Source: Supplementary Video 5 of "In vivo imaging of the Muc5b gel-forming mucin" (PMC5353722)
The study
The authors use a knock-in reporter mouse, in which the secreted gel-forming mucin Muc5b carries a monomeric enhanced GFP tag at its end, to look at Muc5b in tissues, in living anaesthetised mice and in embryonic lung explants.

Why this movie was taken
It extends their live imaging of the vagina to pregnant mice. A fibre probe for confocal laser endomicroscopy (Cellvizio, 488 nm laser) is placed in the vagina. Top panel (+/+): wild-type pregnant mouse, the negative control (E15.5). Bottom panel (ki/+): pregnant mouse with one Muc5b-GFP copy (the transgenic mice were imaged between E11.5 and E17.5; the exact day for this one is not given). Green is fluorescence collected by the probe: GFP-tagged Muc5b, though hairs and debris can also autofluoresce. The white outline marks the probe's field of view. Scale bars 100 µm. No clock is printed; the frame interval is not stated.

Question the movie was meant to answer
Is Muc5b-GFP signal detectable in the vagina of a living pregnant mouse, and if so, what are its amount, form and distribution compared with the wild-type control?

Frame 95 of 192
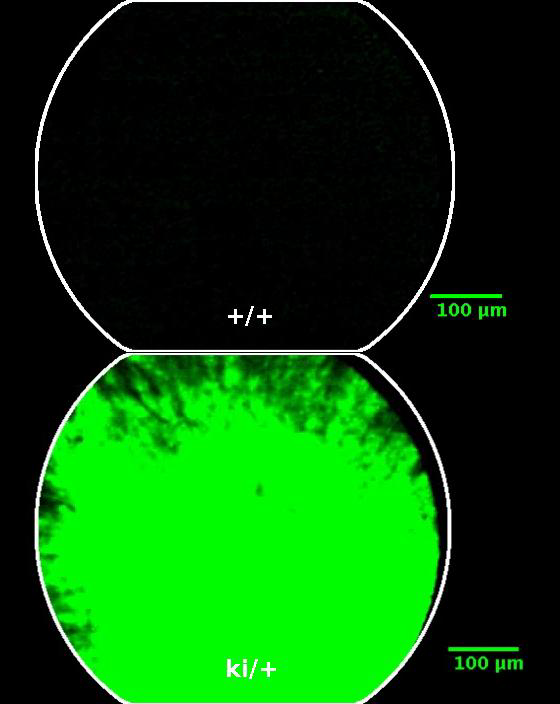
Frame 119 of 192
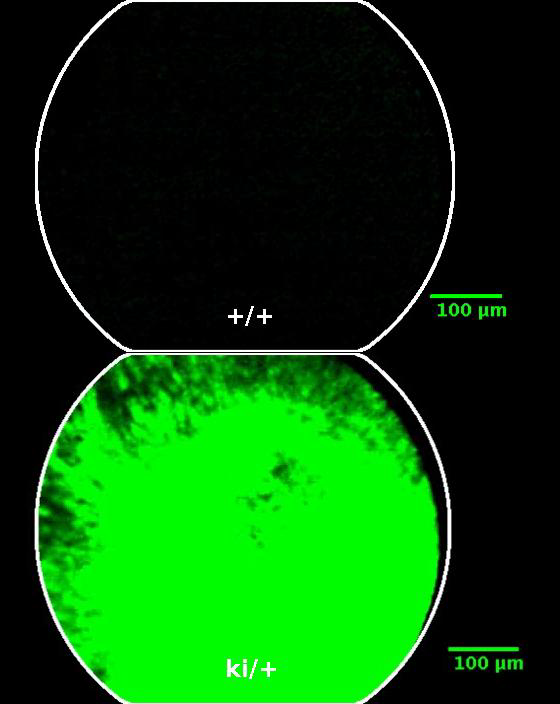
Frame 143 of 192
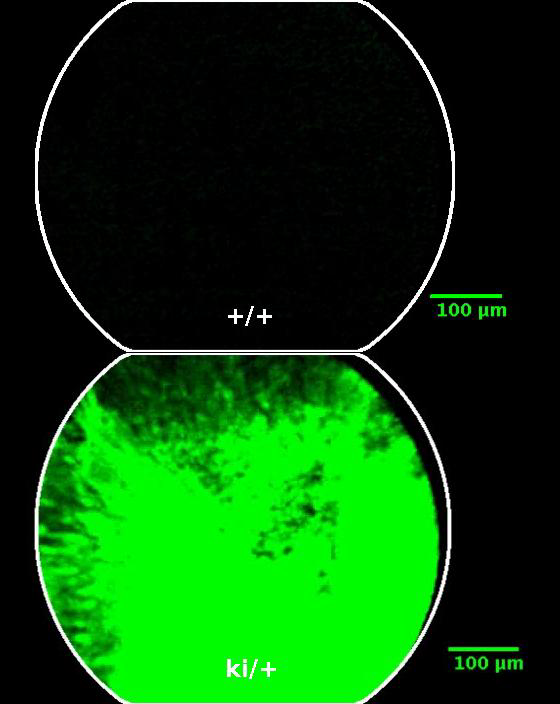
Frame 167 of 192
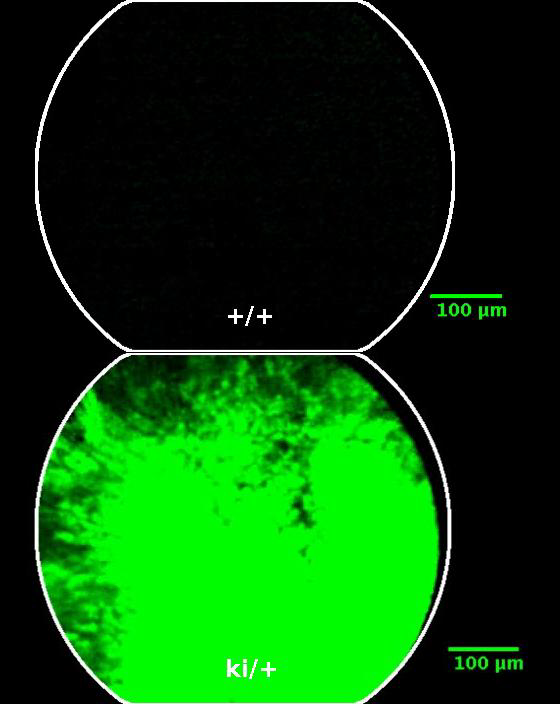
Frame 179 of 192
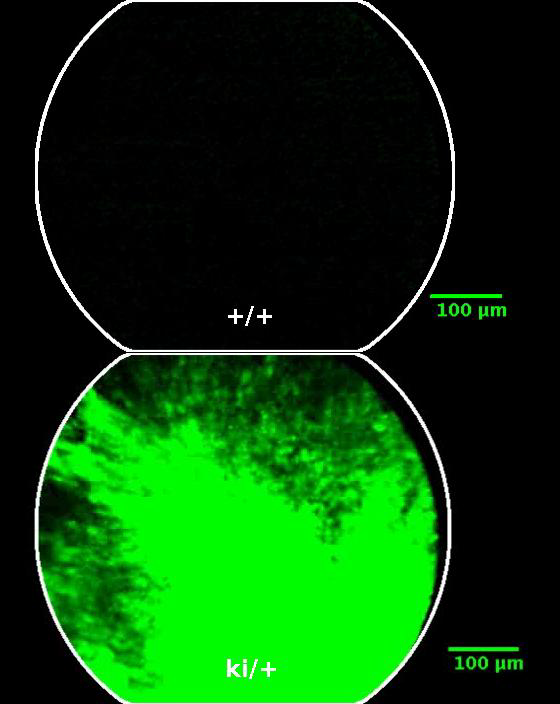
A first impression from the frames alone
Muc5b gel keeps arriving over about 1 mm of slide, as if the probe lies in a plug-like mass. Texture travels roughly 950 µm toward the upper margin from frames 95 to 192, yet thick, mostly saturated gel keeps entering from upstream and no bare wall or tissue pattern is clearly seen there. With a field of about 600 µm, the cohesive deposit could extend over about 1.5 mm. That fits a lumen-filling mass better than a thin coat or isolated strands. In women, cervical mucus forms a pregnancy plug; according to the notes, a mouse plug has not been examined. A plug-like mass here is inference, because slipping, stretching or a lump carried on the tip could lengthen the apparent deposit.

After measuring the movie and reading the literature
Pregnant-mouse mucus slides past probe; plug unproven
In the one published movie of a pregnant reporter mouse, about 0.9 mm of glowing mucus slid one way across an imaging probe's tip, but most of the picture is overexposed and the authors describe this mucus as sticking to the probe, so the movie cannot tell whether it was a plug.

What would decide between a plug and merely abundant sticky mucus is gel thickness, width, attachment and probe position. None can be measured here, and only one pregnant ki/+ movie was published out of five mice imaged.

What is seen is a real slide. From frame 95 to 192 the upper-middle texture moves a net 935 µm toward the upper-left rim. Movement is upward in 94 of 97 steps, and split zones and thresholds agree at 893-937 µm. The tracker passed synthetic tests under the same fixed brightness envelope. Little bare area opens: the darker zone stays well above wild type, and the largest dark patch is 56 µm in sampled frames.

Several measurements narrow the claim. No landmark was followed beyond 328 µm, so the distance is stitched from many parcels. The lower centre and right are nearly blind: nine vectors in four frames near that margin. Saturation falls from 93% to 48% of the field, so supply is not constant. The mucus fans sideways as it moves, although landmark pairs show only weak spreading and no lengthwise stretch.

The most useful comparison is one non-pregnant proestrus movie. It fills up to 90% of the field with saturated mucus, so a full field is not specific to pregnancy; but its motion was to-and-fro, so it does not reproduce the slide. The authors describe mucus sticking to the probe in both. My own test of sticking did not support it: a body that looked fixed to the tip moved about 56 px. Sticky mucus slipping over the tip is still my preferred reading, at about 60%, resting on the authors' legend. A bounded lump squeezed past the rim gets about 20%, and a plug-like mass about 15%. What drives the motion is untested.

The paper already reports abundant thick mucus in pregnancy and shows one frame of it, without any extent. In 2020 the group wrote that a mouse plug, 'if it exists, has not been examined yet'. A 2022 title from that group names a porous cervical mucus plug in mice; I could not open it. Muc5b-expressing goblet cells line the pregnant mouse cervix. The general idea is thus already in print, and what remains is one stitched distance in one mouse. Sections of intact cervix and vagina would settle it.

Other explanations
1. Plug-like, lumen-filling mass of 1.5 mm or more through which the probe moves (about 15%). For: one-way travel of about 0.9 mm plus a field of about 600 µm, little lengthwise stretch, little bare area; proestrus did not show this travel. Against: no thickness or width; entry margin nearly blind; signal halves; site named as vagina; proestrus also fills the field.
2. A bounded lump squeezed or pressed out past the rim (about 20%). For: fanning and positive divergence at frames 94-136 and 173-192, and upper-zone dimming. Against: divergence is about zero at 161-173 (-0.09 +/- 0.33) and weak in landmark pairs; no flow centre in the trackable area.
3. Thin coat or scattered strands (about 4%). For: saturation hides thickness. Against: nearly continuous cover over about 0.9 mm.
4. Tracking, duplicate-frame or fixed-envelope artefact (<1%): synthetic tests pass and no frames repeat.
5. Autofluorescence (<1%): the wild-type panel is dark, but it is one mouse.

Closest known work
Nearest opened: PMC5353722 (source): same movie, abundant thick mucus stuck to the probe; what it lacks is the sliding distance. PMC7663572 (opened, same group, 2020): a plug is 'suspected' in mice and 'the mouse CMP, if it exists, has not been examined yet'; only Muc5b had then been found in the mouse genital tract. PMC13723408 (opened): goblet cells are the primary luminal cells of the mouse endo- and ectocervix in pregnancy, with Muc5b as a marker; it concerns cells, not gel extent. PMC2409310 (opened): human pregnancy plug contains MUC5B. PMC10770079 (opened): MRI of the pregnant mouse tract; the passages read describe organ size, not mucus. Not openable: PMC9218384, Lacroix et al. 2022, 'A porous cervical mucus plug leads to preterm birth induced by experimental vaginal infection in mice', known only from its title and citation in PMC13723408. Its title implies a mouse plug has been studied since 2020; contents unchecked. PMC3731331 and PMC5583328 (not opened): human pregnancy mucus. Left as new: only a stitched travel of about 0.9 mm in one movie.

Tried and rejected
First tracker: patches touching the field border pulled edge speeds toward zero; replaced by interior patches with synthetic controls. Squeeze centred on the field: mean flow there is 3-12 px/frame up and left, so no flow centre in view. Lengthwise stretch as the source of the distance: not supported by landmark pairs. Bodies locked to the tip as proof of sticking: I first judged this by eye; tracking shows they move about 56 px over frames 12-21, so I withdrew it. Repeated frames: none. Mosaic at lower gain: impossible, since saturated pixels hold no texture. The 2022 mouse-plug paper could not be opened, and searches ran out.

